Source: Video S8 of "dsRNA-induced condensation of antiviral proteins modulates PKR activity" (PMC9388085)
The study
The authors ask where the antiviral kinase PKR, a sensor of double-stranded RNA (dsRNA), is located in human cells that have received dsRNA, and how this relates to PKR activity and to cytoplasmic RNA-protein granules. They use A549 cells transfected with poly(I:C), a synthetic dsRNA, usually 500 ng/mL.

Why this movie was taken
It is one of a pair used to look at the physical behaviour of PKR in living cells. Magenta is most likely mApple-PKR, a red fluorescent fusion stably introduced into A549 cells lacking their own PKR; whether these cells also lack RNase L is not stated for this file. Those lines also carry GFP-G3BP1, but no second colour is evident in the frames shown. Single panel, 90 frames; the printed clock runs from 0.0 to 222.5 min, so about 2.5 min per frame. Time zero relative to transfection is not stated for this file. The white bar is a scale bar; its length is not given for this movie.

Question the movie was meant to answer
How is PKR signal distributed in the cell over time, and how do any structures it labels behave and interact?

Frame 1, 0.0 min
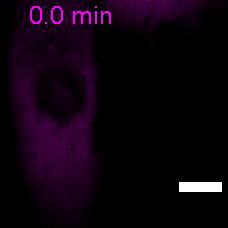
These are human A549 lung epithelial cells in which the marker, most likely mApple-PKR, stands in for the cells' own missing PKR. PKR patrols the cytoplasm for double-stranded RNA, a hallmark of viral replication that poly(I:C) mimics. From other work, its two RNA-binding domains latch onto dsRNA, bringing kinase domains together so that they dimerise and phosphorylate one another. Active PKR then phosphorylates eIF2α, which shuts down most translation initiation and can release mRNAs that gather with G3BP1 into stress granules. The movie asks whether PKR stays dispersed through this response or gathers into assemblies, and how those assemblies behave.

At this moment PKR is spread through the cytoplasm of an elongated cell and largely kept out of the nucleus, the dark oval surrounded by signal. A second cell, only partly in view, also has diffuse signal. I see no distinct PKR foci; the slight mottling is close to noise, and a faint patch near one end of the cell is too weak to call an assembly. Most PKR is therefore probably soluble, or in complexes too small to resolve. This does not show that it is inactive: the marker reports location, not phosphorylation, and the time since transfection is unknown.

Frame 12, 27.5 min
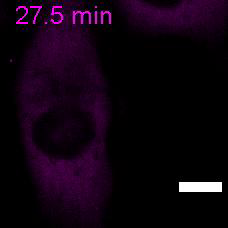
PKR stays dispersed in the cytoplasm over these 27.5 minutes and remains largely kept out of the nucleus, with no distinct or persistent foci. The faint patch noted near one end of the cell has not developed into an assembly. If dsRNA is already engaging PKR, the complexes are either too small or too few to stand out from the diffuse pool; alternatively, sensing may not have begun.

What does change is the cell itself. Its nucleus moves steadily along the long axis, and the end it leaves behind tapers. The neighbouring cell shifts the same way, so field drift may contribute, but its smaller shift suggests that the main cell is also migrating or repositioning its nucleus, probably by ordinary cytoskeletal forces. The nucleus's broader outline could reflect rotation, flattening or a different focal plane. Dim areas beside it probably mark organelles that exclude PKR. The weak signal inside the nucleus could be a small nuclear pool or out-of-focus cytoplasm.

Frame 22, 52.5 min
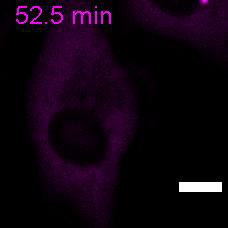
PKR has now gathered into a bright, compact assembly in the neighbouring cell, beside its nucleus, while the rest of that cell's PKR stays diffuse. The focus lies at the edge of the view and was absent at 47.5 min. The nucleus beside it hardly moved in those last 5 minutes, so the assembly either formed or brightened quickly, or moved into view or focus. A likely basis is many PKR molecules binding dsRNA, which offers multiple docking sites, and the complexes clustering together. An aggregate or a fluorescent protein-filled lysosome cannot be excluded from one partial view, and concentration alone does not prove kinase activity.

The main cell still has only dispersed PKR, so the cells may be responding at different times, perhaps because they took up different amounts of dsRNA. Its slightly brighter area beside the nucleus is broad and soft-edged, more like thicker cytoplasm than a focus. This cell is remodelling: its flank bulges, its far end narrows and its nucleus rounds up, consistent with continued migration.

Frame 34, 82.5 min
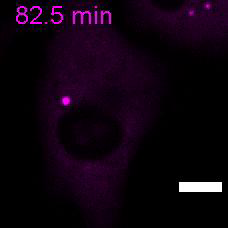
PKR in the main cell has now condensed too, into one bright, round assembly just outside the nucleus. The focus is absent at 65 min, already intense at 67.5, peaks by about 72.5 and persists through 82.5 min. Arrival from another focal plane is possible, but the diffuse pool drops by roughly a fifth as the focus appears, while the neighbour's barely changes, as expected if PKR is being drawn from it. Later loss is harder to assign, because diffuse signal keeps falling while the focus itself dims slightly; thinning of the spreading cell or clusters at other depths could contribute. Many PKR molecules docking on clustered dsRNA remains the likely basis. A simple aggregate is still possible; a lysosome is less likely, since PKR clusters in another human cell line did not overlap lysosomes (PMC9086502).

The assembly is mobile. It first shifts along with the nucleus, then slides back along the nuclear edge by about a quarter of the scale bar between 75 and 82.5 min, while the nucleus stays nearly still, probably through cytoplasmic flow or transport. Its roundness does not establish that it is liquid, since small solid clusters also look round.

The neighbouring cell now shows two separate foci; the second may have formed there or moved into view. Delayed assembly in the main cell supports differing onset times between cells.

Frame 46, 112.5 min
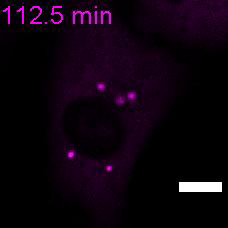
PKR in the main cell now sits in several separate assemblies around the nucleus. One focus at 82.5 min becomes three at 87.5 and five by 90, one of them still faint, after which the count holds. New foci appear on the opposite side of the nucleus while the original apparently persists, which argues against simple fragmentation. They probably nucleate independently on separate dsRNA clusters, although some could have moved into focus.

The diffuse pool keeps dimming while the neighbour's stays about as bright, so bleaching is unlikely to be the main cause. Yet after 90 min the visible foci together gain little, so this loss is not simply matched by their growth; PKR may be joining clusters at other depths, or the spreading cell may be thinning.

If the first focus is the one followed throughout, it jumps along the nuclear edge by about half the scale bar between 82.5 and 87.5 min, then drifts further, so it is carried about rather than anchored. Its signal falls to about half, through lost PKR or defocus. Two foci draw closer but stay distinct for 20 minutes; because contact is uncertain, this neither supports nor rules out liquid-like fusion.

The neighbour's foci leave the view as that cell shifts, so their disappearance does not show disassembly.

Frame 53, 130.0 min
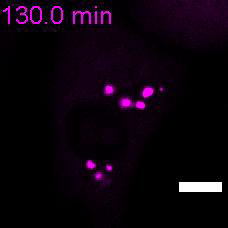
PKR is now moving from the diffuse pool into its assemblies much faster. All the main cell's foci brighten, and their summed signal about doubles between 120 and 127.5 min, a lower limit because some are saturated. Even the first assembly, which had been fading, nearly triples after 115 min. Over the same 15 minutes the main cell's cytoplasm dims by about two-fifths while the neighbour's barely changes, so bleaching cannot explain the loss; recruitment to dsRNA probably accounts for much of it.

New assemblies also keep appearing. One near the cell margin goes from barely detectable at 115 min to intense at 117.5, then travels steadily toward the nucleus, perhaps by motor transport or cortical flow. Others appear beside the earlier pair and on the opposite side of the nucleus, bringing the count to about eight; some may have entered focus.

The pair itself touches by 115 min and by 125 reads as one elongated body. That could be slow coalescence, but overlap below the resolution limit looks the same. The marginal assembly is lumpy at first and later more compact, which suggests clustered smaller units that relax or pack slowly, rather than a fast-flowing liquid.

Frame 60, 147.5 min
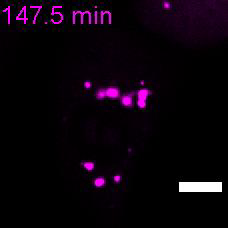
PKR assemblies in the main cell now touch and stick, but they relax at different rates. On one side of the nucleus, two assemblies meet by 132.5 min and still form a long body with a waist 15 minutes later. A neighbouring assembly appears as a touching pair about twice as long as wide at 132.5 min and packs into one nearly compact body by 142.5; a dimmer focus then settles against it. On the opposite side, a small focus comes up against a larger one at 142.5 min and is separate again by 145, so proximity does not ensure fusion, although they may have been at different depths. Together this suggests cohesive, gel-like clusters, perhaps cross-linked by dsRNA with many PKR docking sites; blur and saturated signal could hide finer boundaries.

Small foci keep emerging near the larger ones, probably new clusters or arrivals from another depth, while the diffuse pool falls to about a sixth of its starting level, suggesting continued recruitment. The neighbour regains visible foci at its edge yet keeps diffuse PKR, so depletion differs between the cells.

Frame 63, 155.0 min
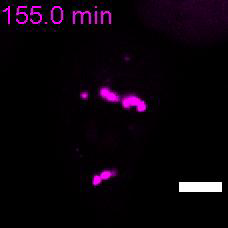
PKR assemblies are now joining into chains that bend and reorient without rounding up. On one side of the nucleus, a round assembly meets the long two-part body beside it by 150 min, forming an arch that flattens only a little over the next 5 minutes. On the opposite side, two foci also touch by 150 min; the pair then changes orientation, and a fainter third focus lies against it by 155. The lobes remain recognisable, supporting cohesive, slowly relaxing clusters, probably held by PKR-dsRNA cross-links, although overlap in depth could mimic contact.

Contact is not always stable. Beside the arch, the dimmer focus that had settled against the compact body pulls partly away at 150 min, closes up again at 152.5 and by 155 forms one elongated body with it, so early contacts may be only loose association or overlap.

This gathering suggests that cytoskeletal transport or flow brings clusters together faster than they can coalesce. A few small, faint foci also come into view farther from the nucleus. Meanwhile, the neighbour's focus slips out of view while its diffuse PKR persists.

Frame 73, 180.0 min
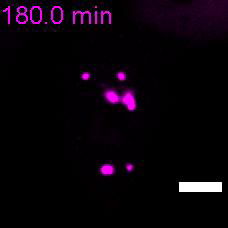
PKR assemblies in the main cell now pack into fewer, more compact bodies, but packing is not the same as fusing. On one side of the nucleus, the touching pair folds into a notched body by 157.5 min, loses its visible notch by 167.5, and then turns through successive orientations as a unit. From 157.5 min on its length stays about 1.3 to 1.7 times its width with no steady decline, so the rounder outline at 180 min fits a tumbling, elongated body seen closer to end-on better than progressive relaxation. Across the nucleus, the arch loses its hollow over about 10 minutes and becomes a shorter, still elongated body, while its neighbour also shortens. These clusters therefore rearrange, as expected of a very viscous or gel-like material held by PKR-dsRNA contacts, although tilting in depth and saturated signal could exaggerate the compaction.

Not every contact leads to fusion. The faint third focus beside the pair separates by 157.5 min and stays apart, and the two larger bodies remain distinct despite a faint bridge that may be blur.

One small focus moves away from the nucleus, mostly between 167.5 and 175 min, then partly back, probably by transport or flow. Another becomes bright by 157.5 min, dims, then brightens again after 172.5, perhaps through better focus, merger with a faint companion or residual PKR recruitment. The neighbour's PKR remains diffuse.

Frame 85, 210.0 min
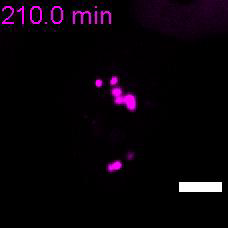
PKR assemblies in the main cell are now separating as well as clustering, which shows how easily overlap can pass for coalescence. One of the two larger bodies resolves by 185 min into a sharp focus and a dimmer, blurred one, so its compact shape was probably two clusters overlapping in depth, although true splitting is possible. Across the nucleus, the tumbling body elongates and shows two lobes by 207.5 min. Its parts evidently stayed cohesive but had not fully mixed; turning in depth probably hid the boundary.

Contacts also come and go. A small focus meets the dim one by 195 min, stays beside it at 200, then is clearly apart by 205. A second touches it at 195 and again at 200 but is apart in between, and the small focus near the two-lobed body touches that body at 197.5 and is free at 200. The dim focus sharpens and joins a chain with the sharp one, which has kept touching the other large body. This favours sticky, gel-like clusters moved by transport or flow over liquid droplets. In other human cells, PKR clusters likewise merge and segregate within minutes (PMC9086502).

The small focus near the two-lobed body fades after 200 min, through defocus or PKR loss. The neighbour's PKR stays diffuse.

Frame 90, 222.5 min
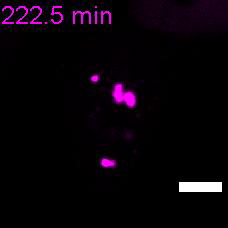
PKR assemblies in the main cell are still being gathered into larger clusters without losing their identity. Beside the nucleus, the two foci that formed the chain pack into one body by 217.5 min. A third, still apart at 215, touches that body at 217.5 and by 222.5 is part of a single elongated mass. The large body alongside stays notched off from it despite long contact, which again favours sticky, slowly rearranging PKR-dsRNA clusters, although overlap in depth could mimic joining.

Across the nucleus, the two-lobed body shows equal lobes at 212.5 min, a compact oval at 217.5 and unequal lobes at 222.5. Such reversals fit two adhering parts tumbling together better than fusion followed by splitting.

The fading focus near it shifts toward the nuclear area while becoming broader and dimmer, so defocus, perhaps over or under the nucleus, now seems likelier than PKR loss. The neighbour's PKR remains diffuse, and no assembly clearly dissolves by the movie's end.

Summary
PKR is a cytoplasmic sensor of dsRNA. From other work, binding dsRNA lets its kinase domains pair, phosphorylate one another and then eIF2α, curbing translation. In this movie PKR (probably mApple-PKR) starts dispersed through the cytoplasm and largely kept out of the nucleus. A bright assembly appears in the neighbouring cell by 50 min, and one appears in the main cell between 65 and 67.5 min. The main cell has five by 90 min and about eight by 130 min, mostly around the nucleus. As they brighten, its diffuse pool falls to about a sixth of its starting level by 147.5 min, probably because PKR is recruited onto clustered dsRNA. From about 115 min the assemblies meet, form chains, tumble and sometimes separate. Some become compact, but several seemingly merged bodies later show lobes again or come apart. By 222.5 min a few large, irregular clusters remain and none has clearly dissolved. The movie shows PKR's location, not dsRNA, kinase activity or translation.

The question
The movie answers the first part clearly for one cell: PKR goes from dispersed (0 min) to a single focus (82.5 min), then to many foci (130 min) in a largely depleted cytoplasm (147.5 min). It answers the second part only partly. PKR assemblies move, touch and stay together, yet often keep their boundaries: the two-lobed body at 210 and 222.5 min, the large body that resolves into two at 185 min, and the contacts made and lost at 195–205 min favour sticky, slowly rearranging clusters over fast-fusing liquid droplets. This fits work in other human cells, where PKR clusters merge and segregate and only about half their PKR exchanges with the cytosol (PMC9086502). Overlap in depth, saturated signal and 2.5-min sampling leave slow fusion possible. One full cell, without visible dsRNA, G3BP1 or phospho-PKR signal, cannot establish composition or activity.

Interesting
1. The main cell loses nearly all its visible diffuse PKR, while the neighbour keeps much more. The cells may differ in dsRNA dose or PKR level. Trapping PKR could limit its access to eIF2α: in other cells eIF2α did not enter PKR clusters and disrupting them raised its phosphorylation (PMC9086502), but other evidence links the foci to PKR-driven translation repression (reviewed in PMC11234502). Depletion is fairly certain, its consequence contested. Test: labelled poly(I:C) at several doses, whole-cell volumes, and phospho-eIF2α staining in the same cells.

2. PKR assemblies end up mostly near the nucleus, and one travels inward after 117.5 min. This could reflect dynein transport or cortical flow; carriage on endosomes is less likely, since PKR clusters elsewhere showed no overlap with early endosomes or lysosomes but did contact the ER and mitochondria (PMC9086502). The inward movement is clear, the mechanism unknown. Test: depolymerise microtubules, inhibit dynein, and label the ER and mitochondria.

3. Brightening accelerates after 120 min, well after the first focus: summed focus signal about doubles in 7.5 min while the diffuse pool falls. PKR clustering could be cooperative, or more dsRNA could be escaping into the cytosol. I am fairly confident in the acceleration, because foci brighten around the whole nucleus. Kinase activity is not needed for clustering in other cells, whereas RNA binding is important (PMC9086502), so dsRNA supply is the first thing to check. Test: image labelled dsRNA with wild-type and RNA-binding-deficient PKR, using z-stacks and unsaturated exposure.

